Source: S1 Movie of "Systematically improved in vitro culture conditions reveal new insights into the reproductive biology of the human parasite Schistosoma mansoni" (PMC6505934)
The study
The authors test culture media for adult Schistosoma mansoni, a parasitic flatworm living in blood vessels, and use them to study egg production and female sexual development outside the host. The medium tied to this movie in the text is ABC169: Basch's medium 169 plus ascorbic acid, red blood cells and a cholesterol/LDL concentrate. Eggs of this species typically have a smooth shell with a lateral spine; the larva that hatches from an egg is called a miracidium.

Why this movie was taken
It is part of checking the quality of eggs laid in culture. It shows one egg laid on day 20 of culture by an adult worm. In the general protocol, eggs were kept for 7 days at 37°C in Medium 199 with serum before hatching tests in artificial pond water; whether this egg was treated so, and its age when filmed, are not stated. Single greyscale transmitted-light view, with no fluorescent marker mentioned. No clock or scale bar is visible in the first and last frames; frame interval and scale are not given.

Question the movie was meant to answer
What does the egg contain after being laid in culture, and does the content show any sign of being alive?

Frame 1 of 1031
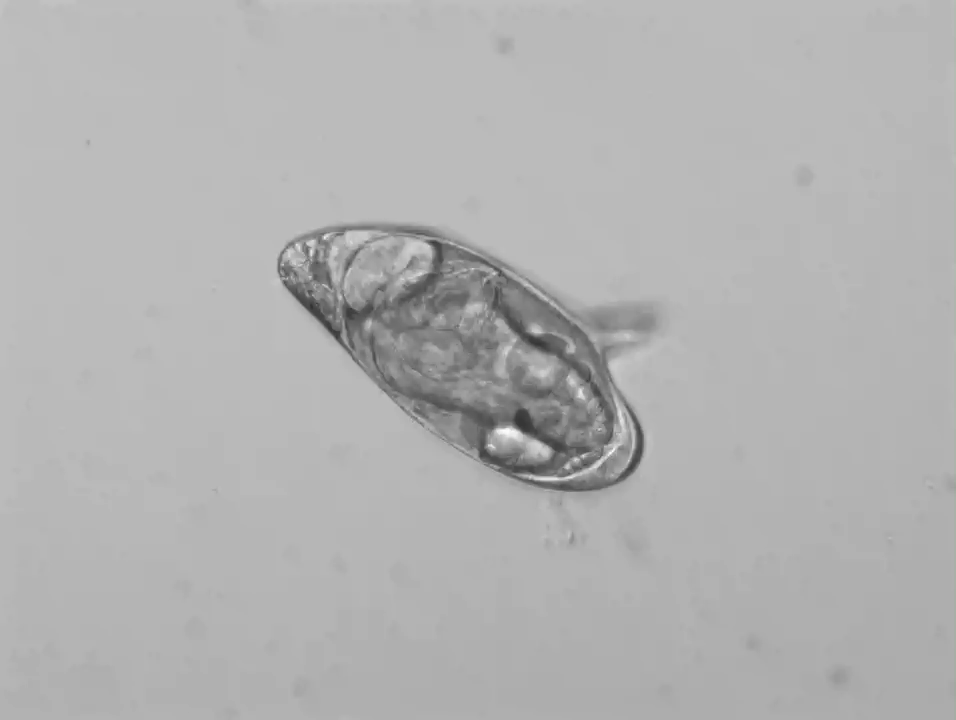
A schistosome egg is a sealed nursery. The female packs one fertilised oocyte with several dozen yolk-bearing vitelline cells, whose secretions harden into a cross-linked protein shell. In normal development, the embryo uses up that yolk over about a week, lays down envelopes beneath the shell and becomes a miracidium: a ciliated, muscular larva with a neural mass, glands, flame cells and germ cells. It hatches in fresh water to seek a snail. Eggs laid in vitro can fail if fertilisation, yolk supply or shell assembly is faulty, so the test is whether this day-20 egg holds a living larva.

This egg already looks far advanced. Its shell is smooth and intact, and the lateral spine projects, out of focus, near the blunter end. Inside lies one large, bounded body with internal structure, rather than a uniform mass of yolk cells, so it is probably a formed or nearly formed miracidium. Fluid-filled space separates it from the shell along much of its flank. The rounded clear body towards the narrow end, the refractile one near the blunt end and the granular material at the narrow tip may be vesicles or yolk remnants. Form alone cannot prove life; muscle contraction, ciliary beating or flame-cell flicker would.

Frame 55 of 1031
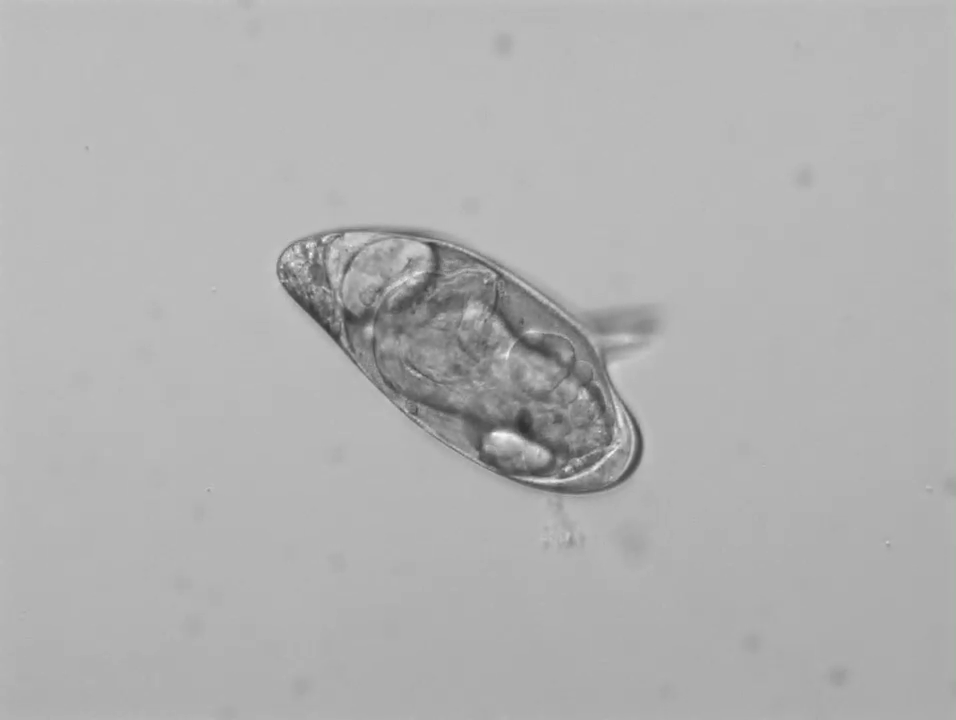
The larva makes no clear contraction or change of posture over this interval, but its surface is not still. Along its front border and the fluid spaces on both flanks, fine texture changes from frame to frame, about one and a half to two times as strongly as deeper larval tissue, while the shell does not share this change. Beating cilia on the larva's surface, perhaps stirring loose material, are the likeliest source; a beat cannot be counted here. The slower changes in the interior mostly reflect a shift in focus, since material outside the shell sharpens too, so they cannot be counted as movement.

The new focal level does show more of its construction. On the flank facing the spine, a thin-walled rounded body and a row of smaller ones toward the blunt end now have clear outlines. They may be fluid-filled vesicles between larva and envelope, or bulging surface cells of the larva; blebbing from damaged tissue would look similar. The curved contours inside the body support an organised larva over undivided yolk, and a living miracidium can rest between contractions while its cilia move.

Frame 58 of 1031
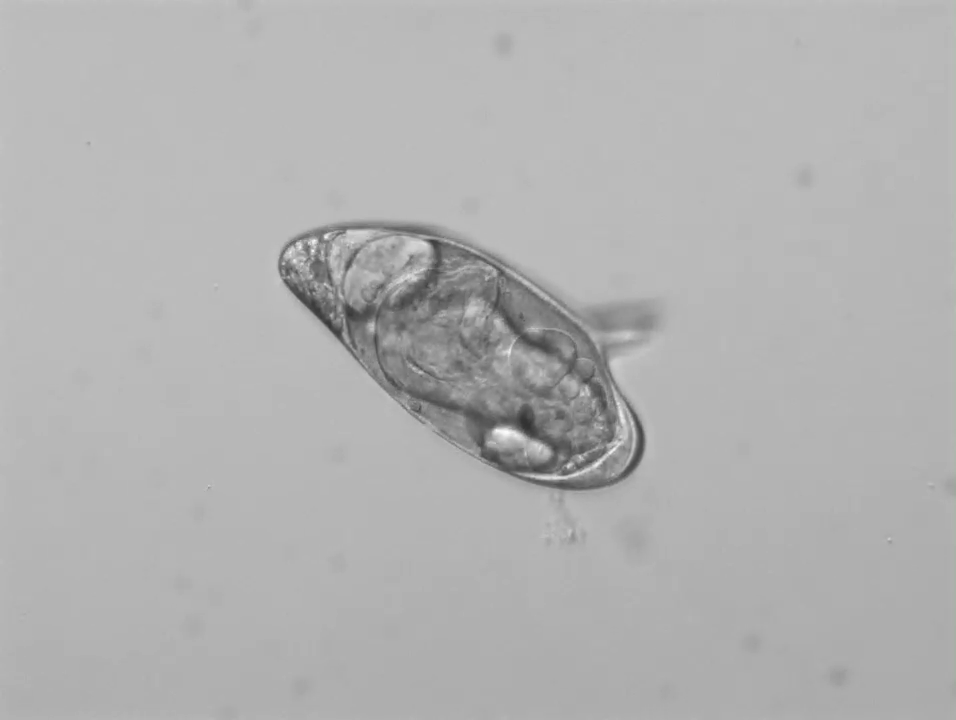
The larva still shows no contraction. Its rounded border toward the narrow end, the curved contours inside it, the flank vesicles and the refractile body near the blunt end keep nearly the same spacing from one another and from the shell. The whole egg shifts slightly within a single frame, together with its spine and the material lying just outside it, so this is a passive shaking of the sample. A muscular miracidium pulling on its body wall would instead change its outline or push the neighbouring fluid-filled spaces out of shape while the shell stayed put.

When the shaking pauses, a different motion is left over. The larva's front border and the fluid along the flank away from the spine keep changing in fine texture, about three times as much as its deep tissue, which fits beating surface cilia and stirred fluid. The thin-walled vesicles neither swell nor collapse over these few frames, so there is no sign of active blebbing here, though the interval is too short to exclude slow degeneration. The larva looks organised and its surface is probably active.

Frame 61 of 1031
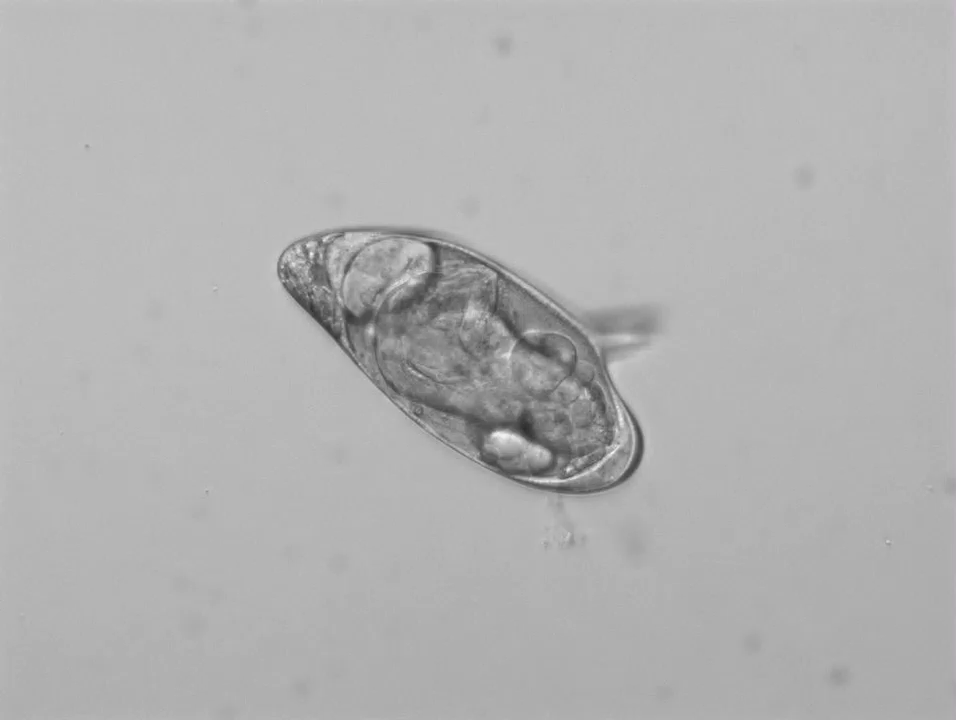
The larva remains at rest, with no contraction or bending that stands apart from the movement of the whole egg. Its rounded front border, the clear body toward the narrow end, the flank vesicles and the refractile body shift by only a small amount along with the shell and spine. This is again mostly passive shaking, with a slight change of focus that alters the inner texture. It is strong enough here to hide any fresh sign of the surface activity seen a few frames earlier.

The refractile body looks lobed, so it is probably a cluster of vesicles or lipid-rich remnants rather than a single organ, though its contents cannot be identified here.

Lack of contraction is weak evidence about viability. In other work on a related species, most larvae showed no activity inside the shell for at least twenty minutes even after water was added (S. japonicum, PMC2575399); the fluid around this egg is not stated. Ciliary or flame-cell beating is the more telling sign, and it does not need the whole body to move.

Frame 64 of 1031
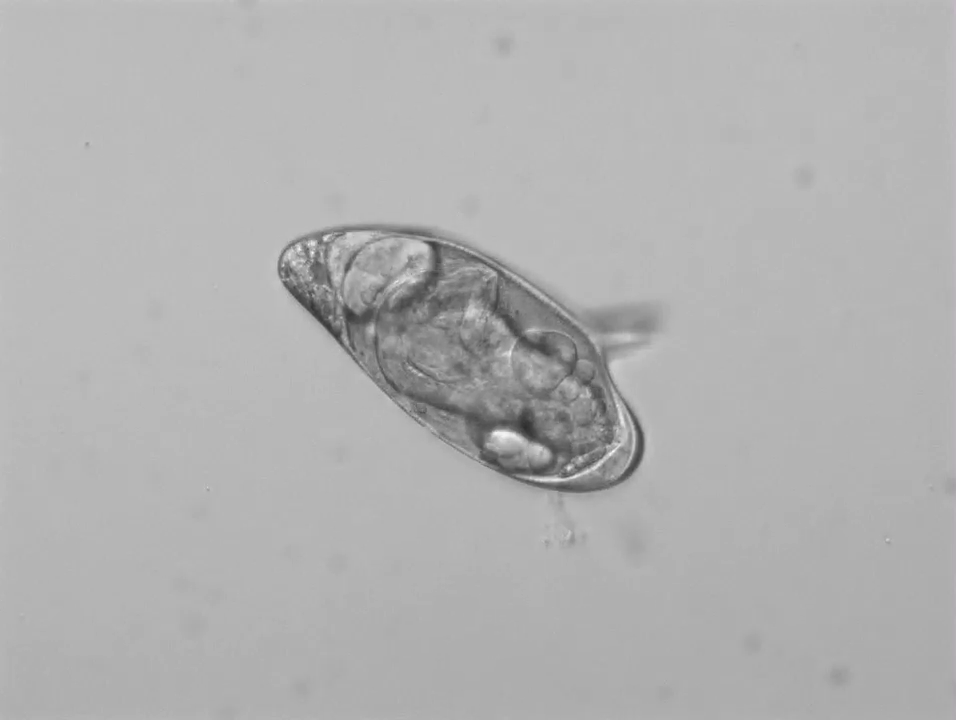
The larva's body is still quiet: its front border, the internal curves and the lobed refractile body keep their positions relative to one another and to the shell, so no muscle contraction shows. The whole egg again shakes very slightly and the focal level shifts a little. That sharpens the small rounded bodies toward the blunt end and adds a faint inner contour to the clear body near the narrow end, without either changing size.

A small granule in the fluid space along the flank away from the spine becomes fainter without travelling, most likely because it is leaving focus or turning. The fine texture around it and at the front border still changes more than the deep tissue does, so weak ciliary stirring may continue, but the shaking of the egg blurs the comparison. In other work, a miracidium left inside a ruptured S. mansoni egg was described as non-motile (PMC3040701), so vigorous beating is not expected of every healthy larva before it hatches. Over so few frames, life is likely but not settled.

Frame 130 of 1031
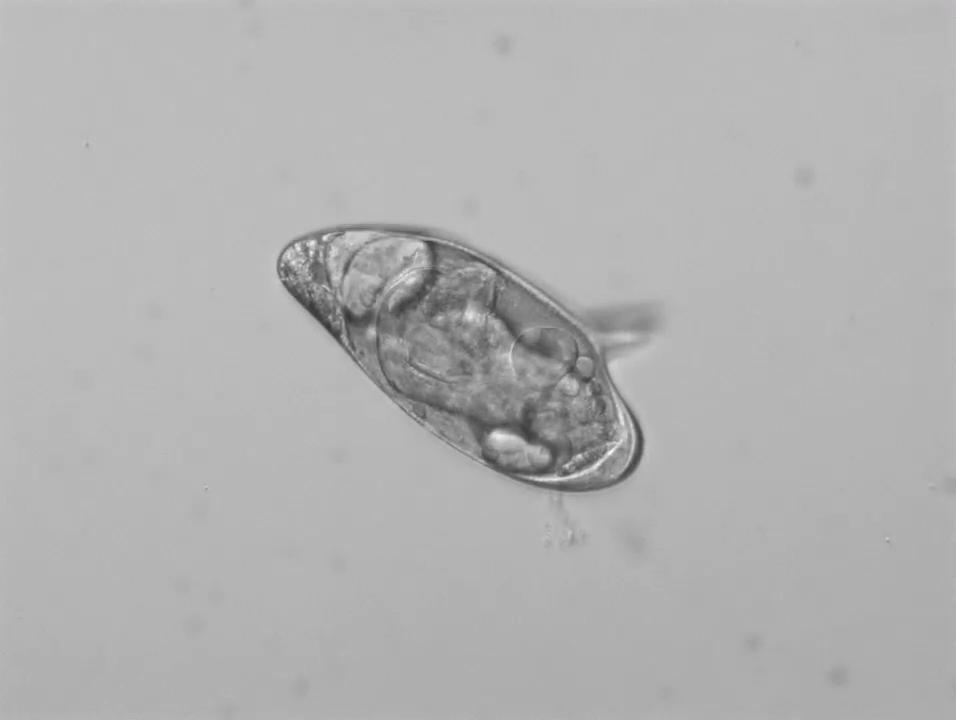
The larva still makes no clear whole-body contraction. Its rounded front border, the large clear body, the flank vesicles and the lobed refractile body hold nearly the same places inside the shell, so it neither lengthens, shortens nor turns.

Its surface, however, keeps moving. Between the front half of the larva and the spine-side shell, fine hair-like streaks change shape and position from one moment to the next, and the front border shimmers in the same way. This activity is about one and a half times that of the deep tissue and does not rise and fall with the shaking of the egg. Beating cilia on the epidermal plates are the likeliest source.

The mottled tissue behind the front border and the dark cleft beside the refractile body alter in shape and contrast more slowly. A steady change of focal depth can explain that, so it is not evidence of muscle activity. The two small vesicles toward the blunt end become crisper without growing, and none of the flank vesicles swells or ruptures, so there is no sign of ongoing breakdown. The surface motion is a good sign of life.

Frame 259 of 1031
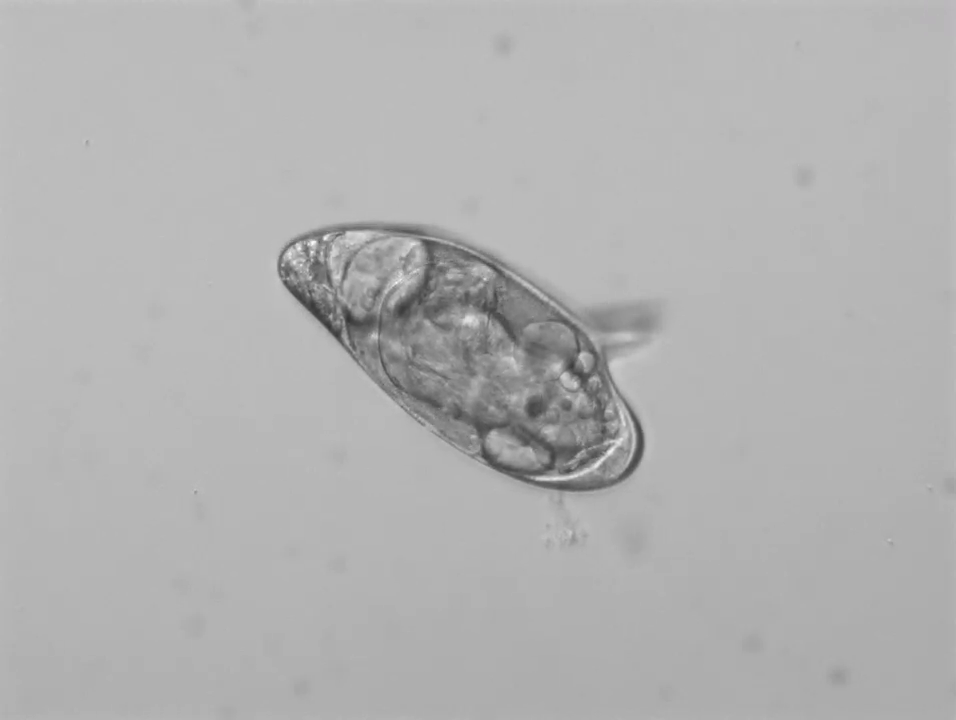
The larva is alive at its surface although its body keeps its posture. Along its front half on the spine side, and along the opposite flank, fine streaks flicker more than twice as strongly as the deep tissue, and this does not follow the shaking of the egg. In the fluid beside the flank away from the spine, loose material is carried about: a blurred granule creeps toward the narrow end, then granules sweep back toward the refractile body, crossing about a tenth of the egg's length in roughly ten frames. Granules beside them do not all move together, so this is stirring rather than displacement of the egg. Ciliary beating is the likeliest driver; a local body movement pushing the fluid is possible.

The slower change is mostly optical. As the focal plane moves through the egg, the refractile body dims into a sharply rimmed vesicle without clearly changing size, the flank vesicle's inner rim fades, and small rounded bodies become clear at the blunt end. Two dark, round spots also resolve nearby; they are probably lipid-rich droplets or small vacuoles seen off focus, although cells cannot be excluded.

So many rounded inclusions could be leftover yolk products or early vacuolation, but the preserved outline and active surface argue against a failing larva.

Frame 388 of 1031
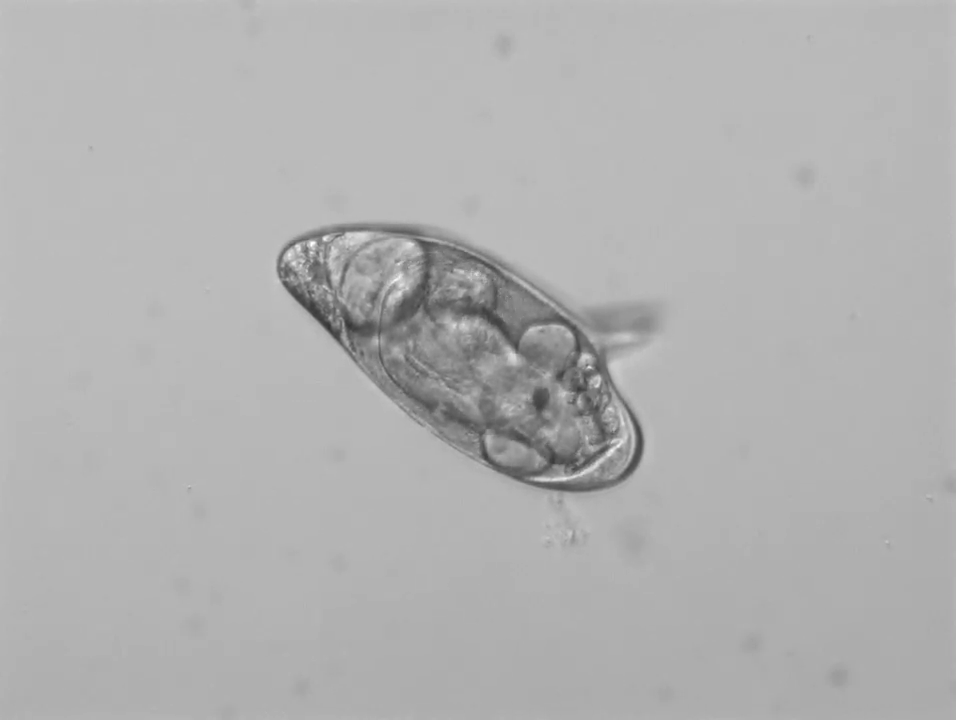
The larva still holds its posture, with no bending or turning inside the shell, but its surface is strongly active. The fine streaks between its front half, the front border and the spine-side shell change shape continually, about three times as strongly as the deep tissue, so they are most likely beating cilia with material they stir. In mid-body a pale, angular streak also changes shape repeatedly; it could be a flame cell or a fold tugged by nearby tissue.

The mid-body tissue slips slightly toward the narrow end in the middle of the interval, by less than one per cent of the egg's length, while the shell and the granular tip stay put. Weak muscle activity is possible, but the changing focal depth makes this uncertain.

Most of the slower change is a shift in focal level: the flank vesicle by the spine regains a sharp rim at the same size, and the small bodies at the blunt end turn from bright to dark-rimmed without spreading or bursting. The spine-side margin is scalloped, with a rounded lobe beside the front border and an indentation before the flank vesicle, which now looks like a separate sac lying against the body. The larger dark spot becomes oval, which refocusing can explain. The larva is structurally intact and very probably alive.

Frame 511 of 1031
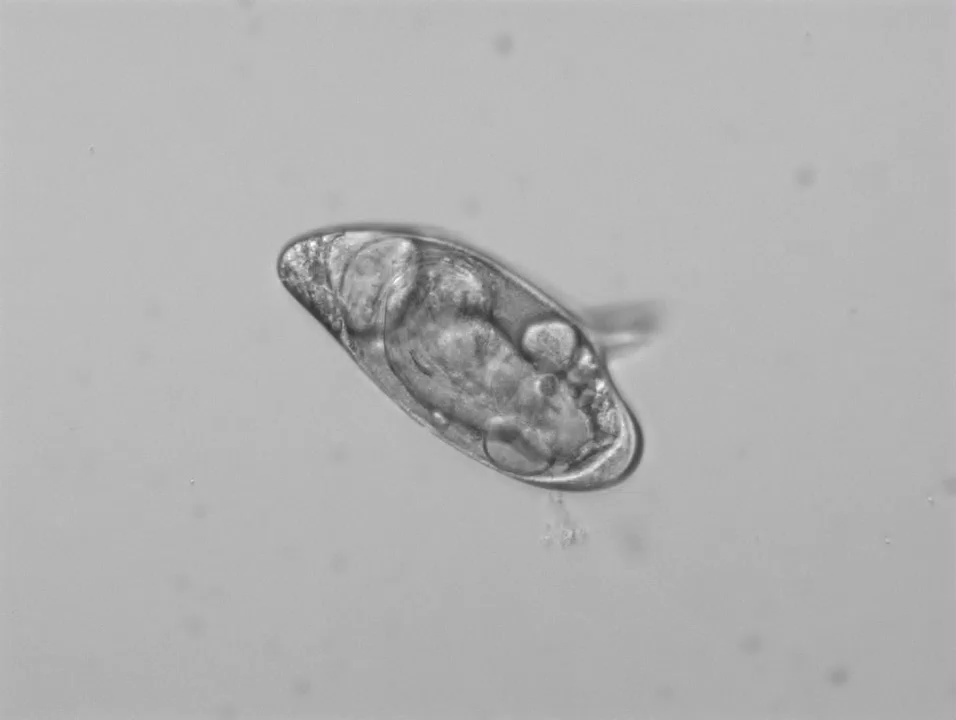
The larva's surface keeps beating while its body stays at rest. Fine streaks in the narrow fluid space along its spine-side front half flicker about two and a half times as strongly as the deep tissue, in a band that follows the larva's outline rather than the shell. The front border, the lobe behind it and the sacs along both flanks keep their arrangement, with no wave of shortening or bending. The small size changes are gradual and accompany refocusing, so they do not show vesicles shrinking or filling.

The larger dark spot gradually turns into a rimmed body with a bright centre while staying almost in place. That contrast reversal fits a small refractile droplet or vacuole seen at another depth. The spine-side margin is now a continuous dark edge running to the flank vesicle, supporting an intact body surface.

A short, slender dark slit sharpens in the larva's front half, near the flank away from the spine. It keeps its shape in closely spaced frames, so a fold or tissue cleft fits at least as well as a flame cell, whose ciliary tuft would flicker. The ciliated surface, not this slit, is the sign that the larva is alive.

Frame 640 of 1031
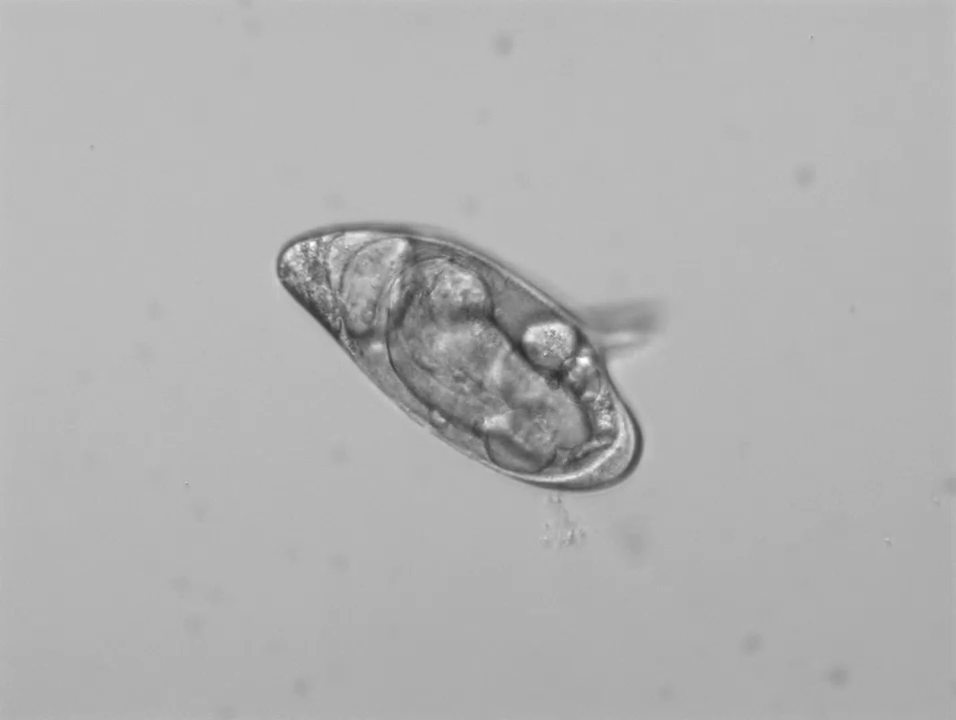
The larva still makes no recognisable contraction: its front border, the sac on the spine side and the shell keep their arrangement. Its surface stays active, with flickering streaks over the front end and along the spine-side margin about three times as strong as the changes in deep tissue, as expected of beating cilia.

Within the spine-side sac, small granules now shift about separately while the sac's wall stays in place. They must be loose in a fluid or soft content. Brownian motion could do this, so it is not by itself a sign of life.

The hind tissue changes gradually. A rounded rear margin emerges, the refractile sac on the opposite flank loses much of its inner rim behind mottled tissue, and the lobe behind the front border gains a crisp outline. The small rimmed body moves slightly but steadily toward the spine-side margin, ending beneath the flank sac; my frame 511 reading that it was staying almost in place now needs softening. Slow shifting of the larva within its envelope could carry it there, but the focal plane is changing too, so refocusing through a tilted structure remains plausible.

The slit in the front half gradually loses contrast, which fits leaving focus and says nothing about beating. The clearer margins support an organised larva, and its moving surface says it is alive.

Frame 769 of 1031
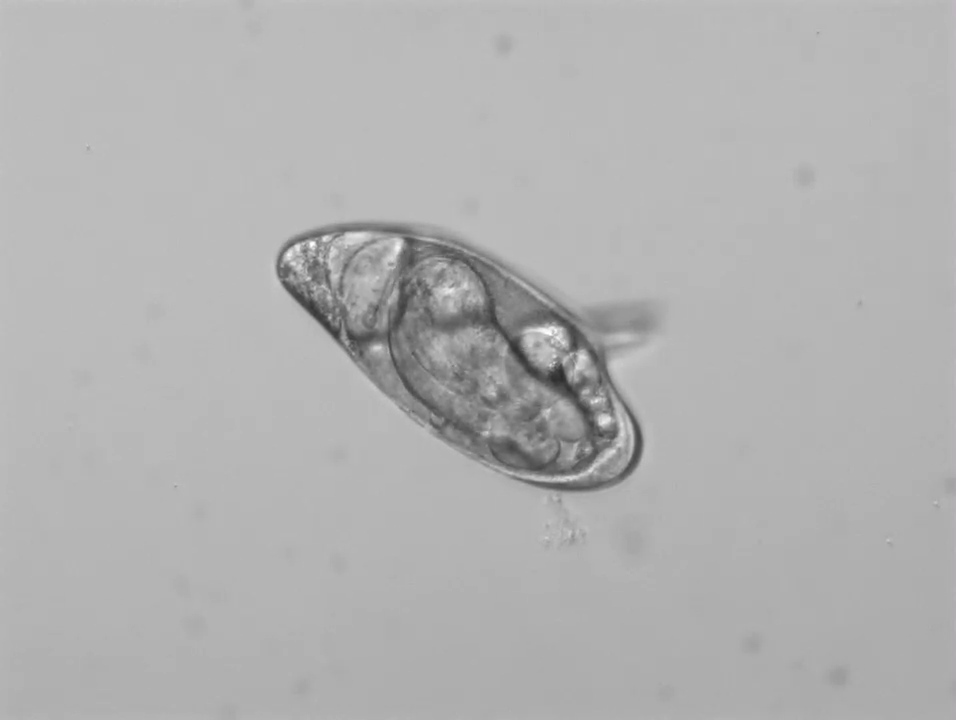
The larva keeps its overall posture: the front border, the lobe behind it and the rounded rear end hold their places in the shell, with no wave of shortening or bending. Its ciliated surface remains active, and the fine streaks over its front end and spine-side margin change between two and three times as much as its deep tissue.

Its interior slowly rearranges. A pale streak in mid-body breaks into patches, and the mottled rear tissue changes pattern over the interval. Mid-body tissue slips slightly toward the narrow end and then begins to return, by about half a per cent of the egg's length, while the shell and granular tip stay put. A weak muscle pull would do this, although uneven refocusing through a thick body is not excluded.

The spine-side sac now shows a bright cap holding loose granules over a smoother, darker compartment. The granules rearrange while the wall stays in place, so the cap's content is fluid or soft; the two parts may be overlapping vesicles or yolk remnants rather than the single sac I described at frame 388. The row of small bodies behind it becomes crisper without spreading. The small rimmed body is soon lost in the dark cleft beneath the sac, so its drift cannot be followed further. The larva remains structurally intact and shows life at its surface.

